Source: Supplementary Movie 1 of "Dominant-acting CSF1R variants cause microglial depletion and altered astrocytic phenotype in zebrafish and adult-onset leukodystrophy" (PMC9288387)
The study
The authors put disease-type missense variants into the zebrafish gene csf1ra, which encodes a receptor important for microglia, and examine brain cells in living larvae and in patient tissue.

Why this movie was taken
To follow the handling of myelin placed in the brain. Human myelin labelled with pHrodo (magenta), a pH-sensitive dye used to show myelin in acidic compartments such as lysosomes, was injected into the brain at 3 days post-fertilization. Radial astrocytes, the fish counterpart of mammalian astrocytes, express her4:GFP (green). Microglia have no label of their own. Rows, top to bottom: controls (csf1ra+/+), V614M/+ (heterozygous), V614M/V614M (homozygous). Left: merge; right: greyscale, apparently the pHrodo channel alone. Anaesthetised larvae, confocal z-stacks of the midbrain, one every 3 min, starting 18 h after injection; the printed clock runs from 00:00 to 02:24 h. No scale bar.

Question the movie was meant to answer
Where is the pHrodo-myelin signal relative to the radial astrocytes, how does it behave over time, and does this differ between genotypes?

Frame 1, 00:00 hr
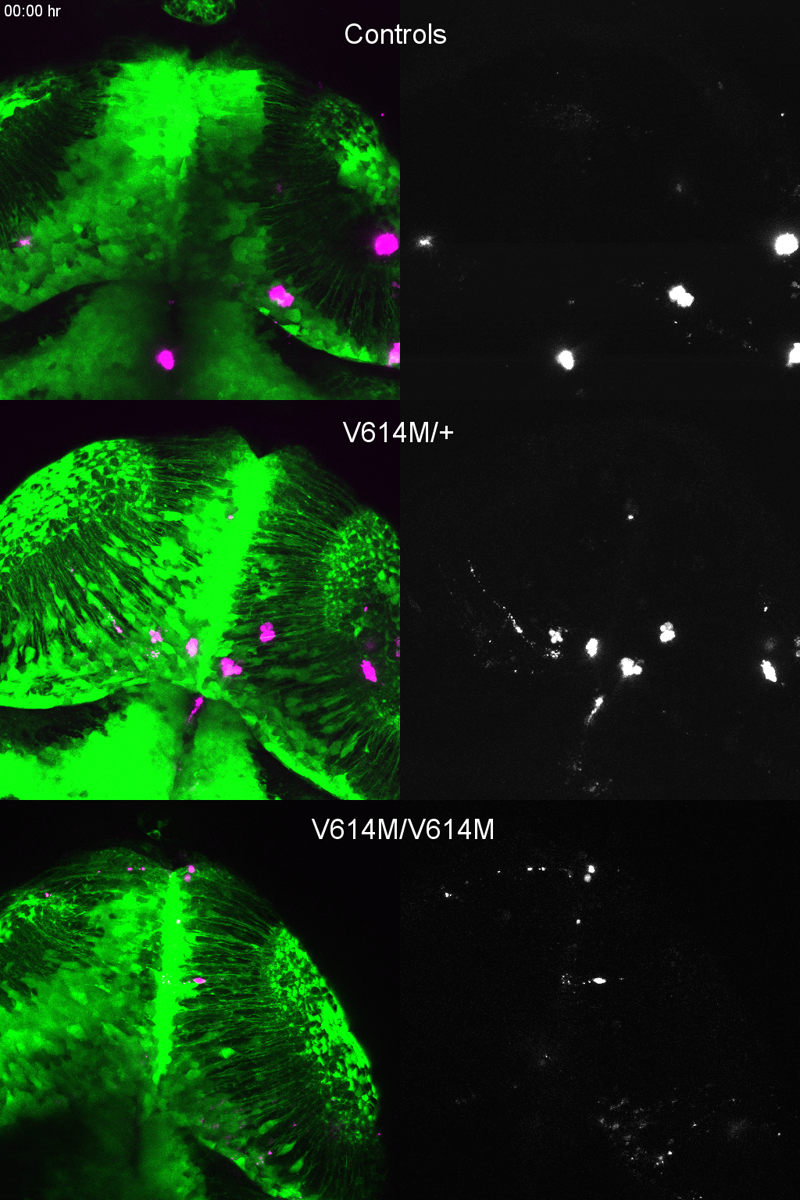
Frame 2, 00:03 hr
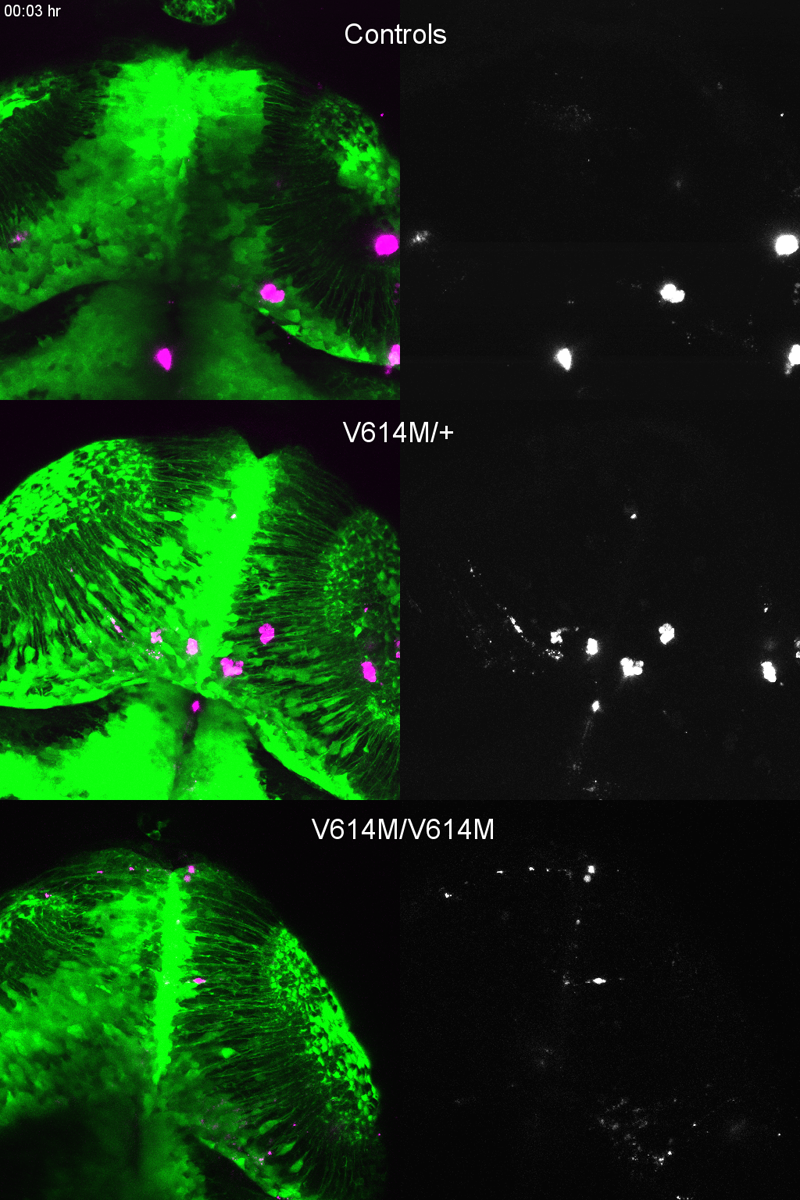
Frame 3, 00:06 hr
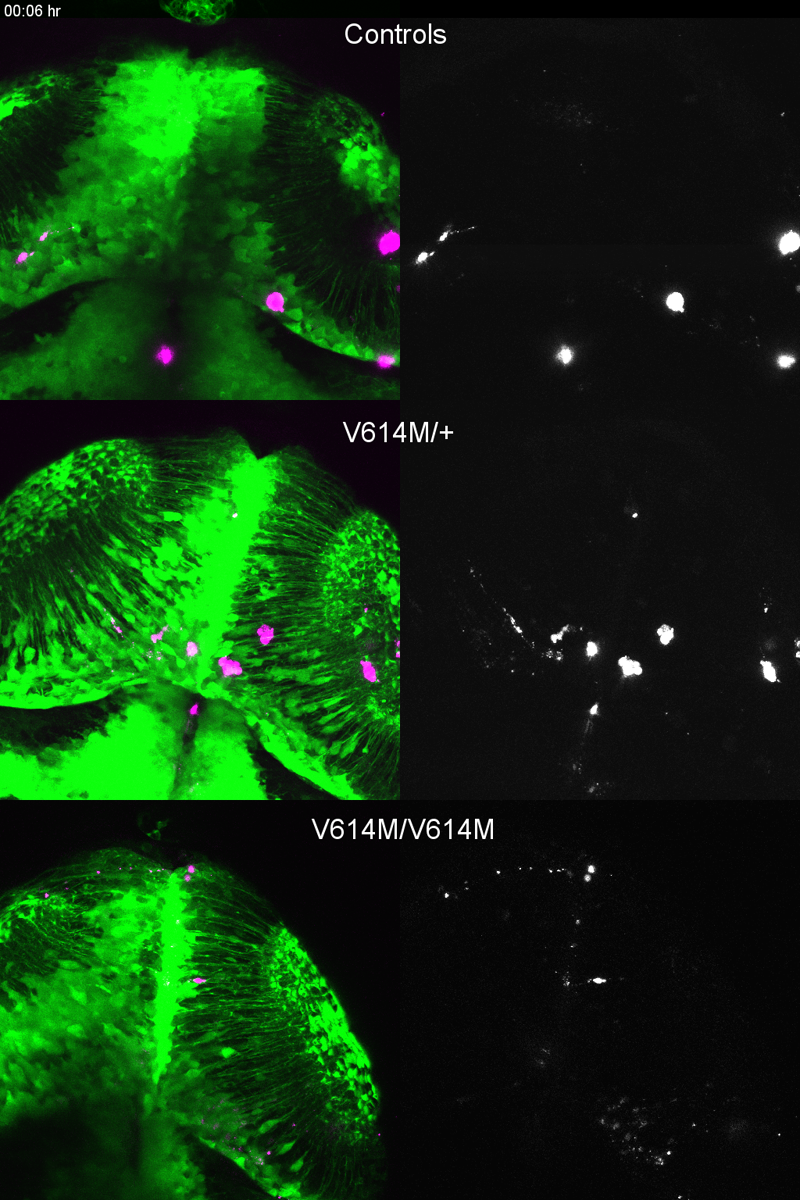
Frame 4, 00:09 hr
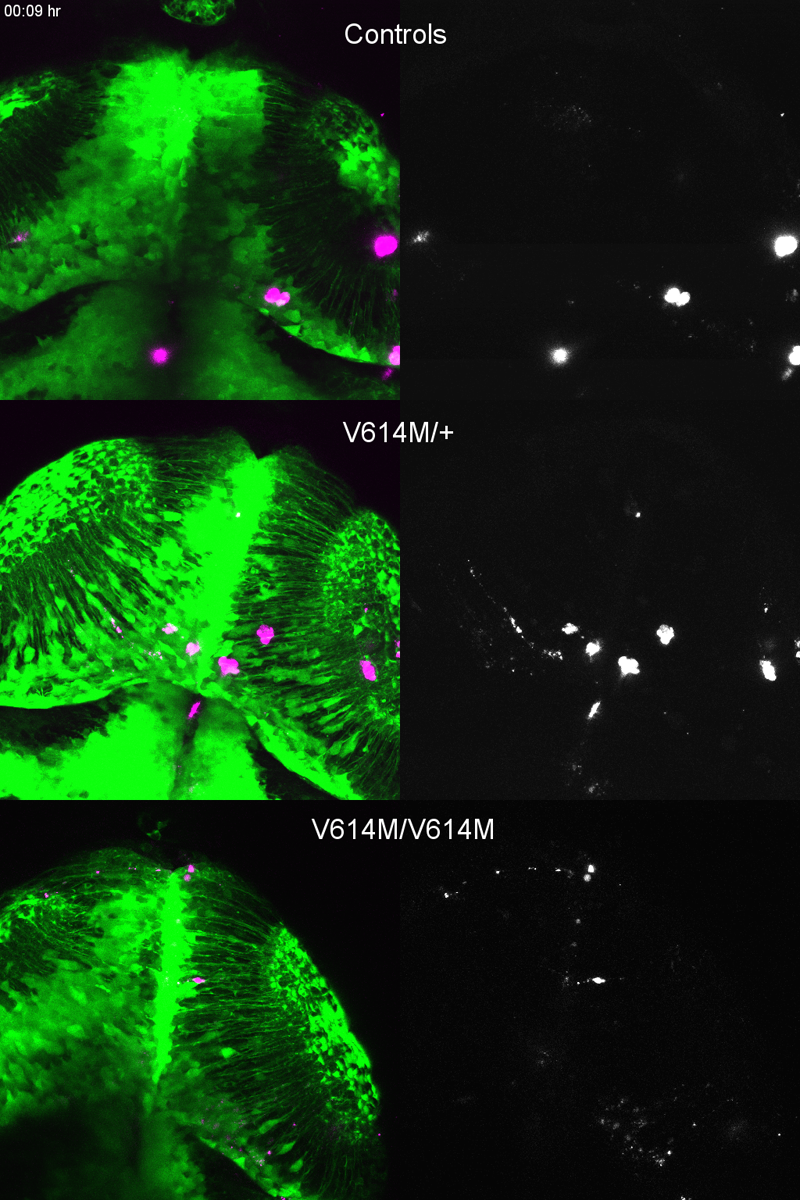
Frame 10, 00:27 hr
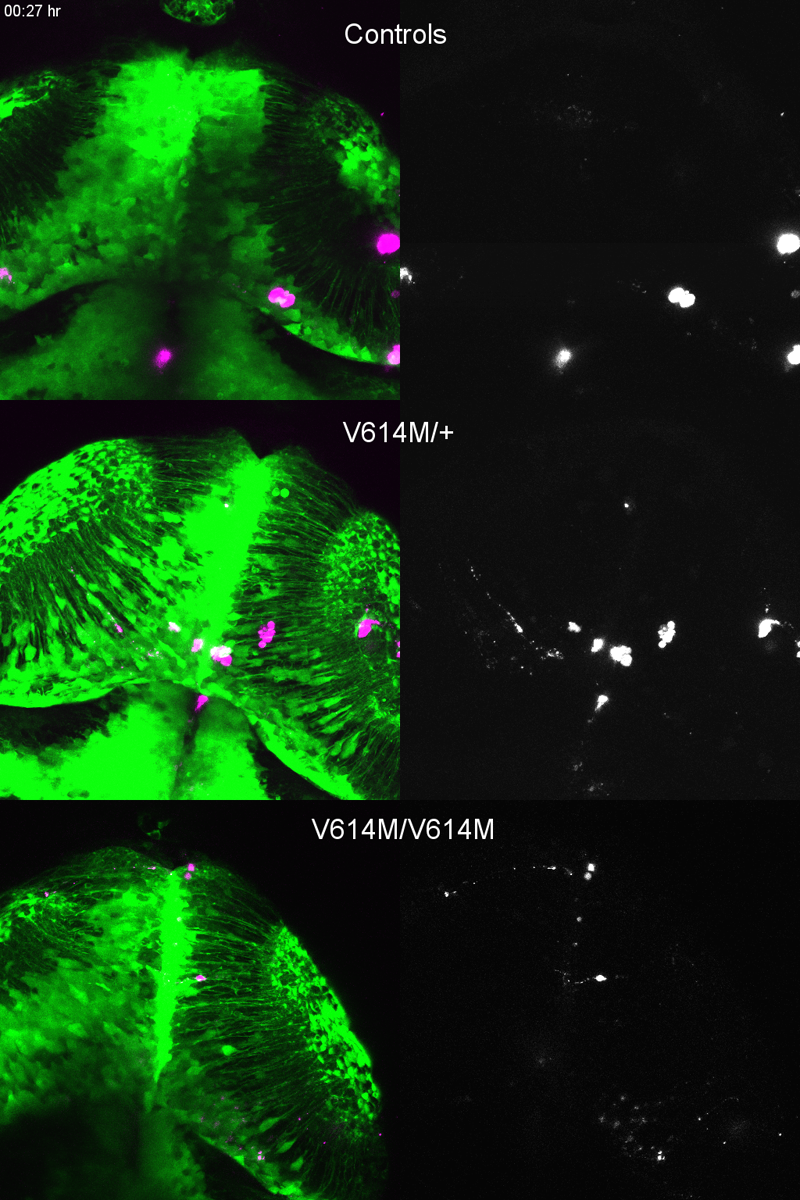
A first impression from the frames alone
Evenly spaced beads repeatedly fill and empty one fixed path. Seen: beads occupy the same arc early, thin by about 00:36-00:45, return at 00:51-00:54, form a regular row at 01:21, thin by 01:39, and return around 02:00-02:06 and 02:18-02:24. The spindle and the front pair stay put throughout. Inference: this is either intermittent traffic of acidic vesicles in one long thin process, or a few fast vesicles caught at successive positions while the z-stack is acquired. In the second case even spacing would report vesicle speed. The front pair could mark the soma or terminal of the owning cell. The owner could be an astrocyte, an axon, a sparse phagocyte or a perivascular cell. Directed transport of ingested myelin in a non-microglial cell would be notable, and the background does not explain it.

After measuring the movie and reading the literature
Acidic myelin specks shifting along one brain fibre
In one fish larva with two mutant copies of csf1ra, small specks of labelled, acidified human myelin keep changing position along one fixed thin path, probably inside a radial astrocyte process, where fast two-way movement of acidic vesicles was already known.

What cannot be tested comes first: there are no single z-slices, no label for one cell and no fast filming, so owner, speed and direction are unproved. One test went against me. A green ridge I first cited as sign of a radial astrocyte is no better than chance, since 49-73% of shifted paths do as well. It is withdrawn.

What is seen is one path in one homozygous csf1ra larva. Specks of acidified human myelin sit on a thin curve from the front midline of the tectum to a lasting outer deposit. The detector finds 108 specks on the mid-path and at most one in each empty parallel strip. Most do not stay: 66 of 80 tracks last a single 3-min frame, and 50 of 71 still do with a loose match. Simulated static specks persist for far longer. Some one-frame tracks are probably flicker, because faint fixed specks at the midline also give a few (5 of 13). A minority park, for up to 8 frames. Stop-and-go vesicle traffic in a thin process fits this best.

The first reader's headline is only half right. Specks do leave and return: frames 14-17 are empty in the mid-path, which chance rarely gives (shuffle p 0.003 or less). But this is one lull, not an established cycle, and spacing is no more even than random except in frame 28. The apparent double lane is tissue drift, and loss at the midline end may be too.

The owner is probably a radial astrocyte (about 60%), resting mainly on the authors' own asterisk on this arc in Fig. 7f. Fig. 7g does not settle it: beads along a her4 fibre are shown for a heterozygote, while the homozygote example is a large round inclusion. An axon is the main rival. One heterozygote thread shows shifting but more persistent specks, a partial repeat.

The source paper reports the uptake but, in the passages searched, not the movement. The same laboratory had already described rapid, bidirectional trafficking of LysoTracker specks in tectal radial fibres, also in controls (PMC6772114). The motion is therefore expected. What is left as new is that shifting acidic specks carry labelled myelin 18-21 h after injection, in one path, with the cell inferred. Slice data and fast single-plane filming with sparse glial and neuronal labels would decide. No genotype effect is claimed.

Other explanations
1) Axon or other neurite with lysosome/endosome traffic, about 22%. For: such traffic is usual in axons (established knowledge); path not tied to GFP by my test. Against: the authors' asterisk. Not excluded.
2) Process of a sparse unlabelled phagocyte or perivascular cell, about 10%. For: microglia have no label. Against: no moving body on the path for 2.4 h; authors saw no microglial uptake in homozygotes.
3) Free particles in a vessel or ventricle, about 4%. Against: beads parked for up to 8 frames.
4) Static beads blinking with focus, drift or noise, about 4% as the whole cause. For: drift is large; 5 of 13 midline tracks were one-frame. Against: injected static beads persist, looser matching still leaves 50 of 71 one-frame tracks. It may explain some one-frame tracks and midline loss.
5) Few fast vesicles strobed by successive slices: possible contributor; no excess of short regular spacing, but slice data are needed.

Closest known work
PMC6772114 (opened passages), same laboratory: LysoTracker specks in radial glial fibres of larval tectum are highly motile with rapid, bidirectional trafficking, in controls and hexb mutants. Same: organism, region, cell type, acidic specks, motility. Differs: no injected myelin; for csf1r double mutants it reports mostly larger lysosomes. Left as new: labelled myelin in the shifting specks, if the owner is a radial astrocyte.
PMC10820749 (opened passages): zebrafish Müller glia take in dying cells, draw them to the cell body, split and pass them on. Differs: retina, whole cells.
PMC8894352 (abstract only): mouse astrocytes take up myelin after ischaemia.
PMC3585007 (abstract only): zebrafish axonal lysosome transport; supports the axon rival.

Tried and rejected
GFP ridge under the path: not above chance, withdrawn. Even spacing: rejected. Repeated cycles: unsupported, threshold-dependent; positive control passed. Two lanes: drift. Slice-timed clusters: no excess at short spacing. Net direction: no clear sided peak. Retreat from the midline (Spearman -0.91): not claimed, focus drift. Clean repeat in the heterozygote: only partial, beads more persistent. Speed and genotype effect: not measurable here.

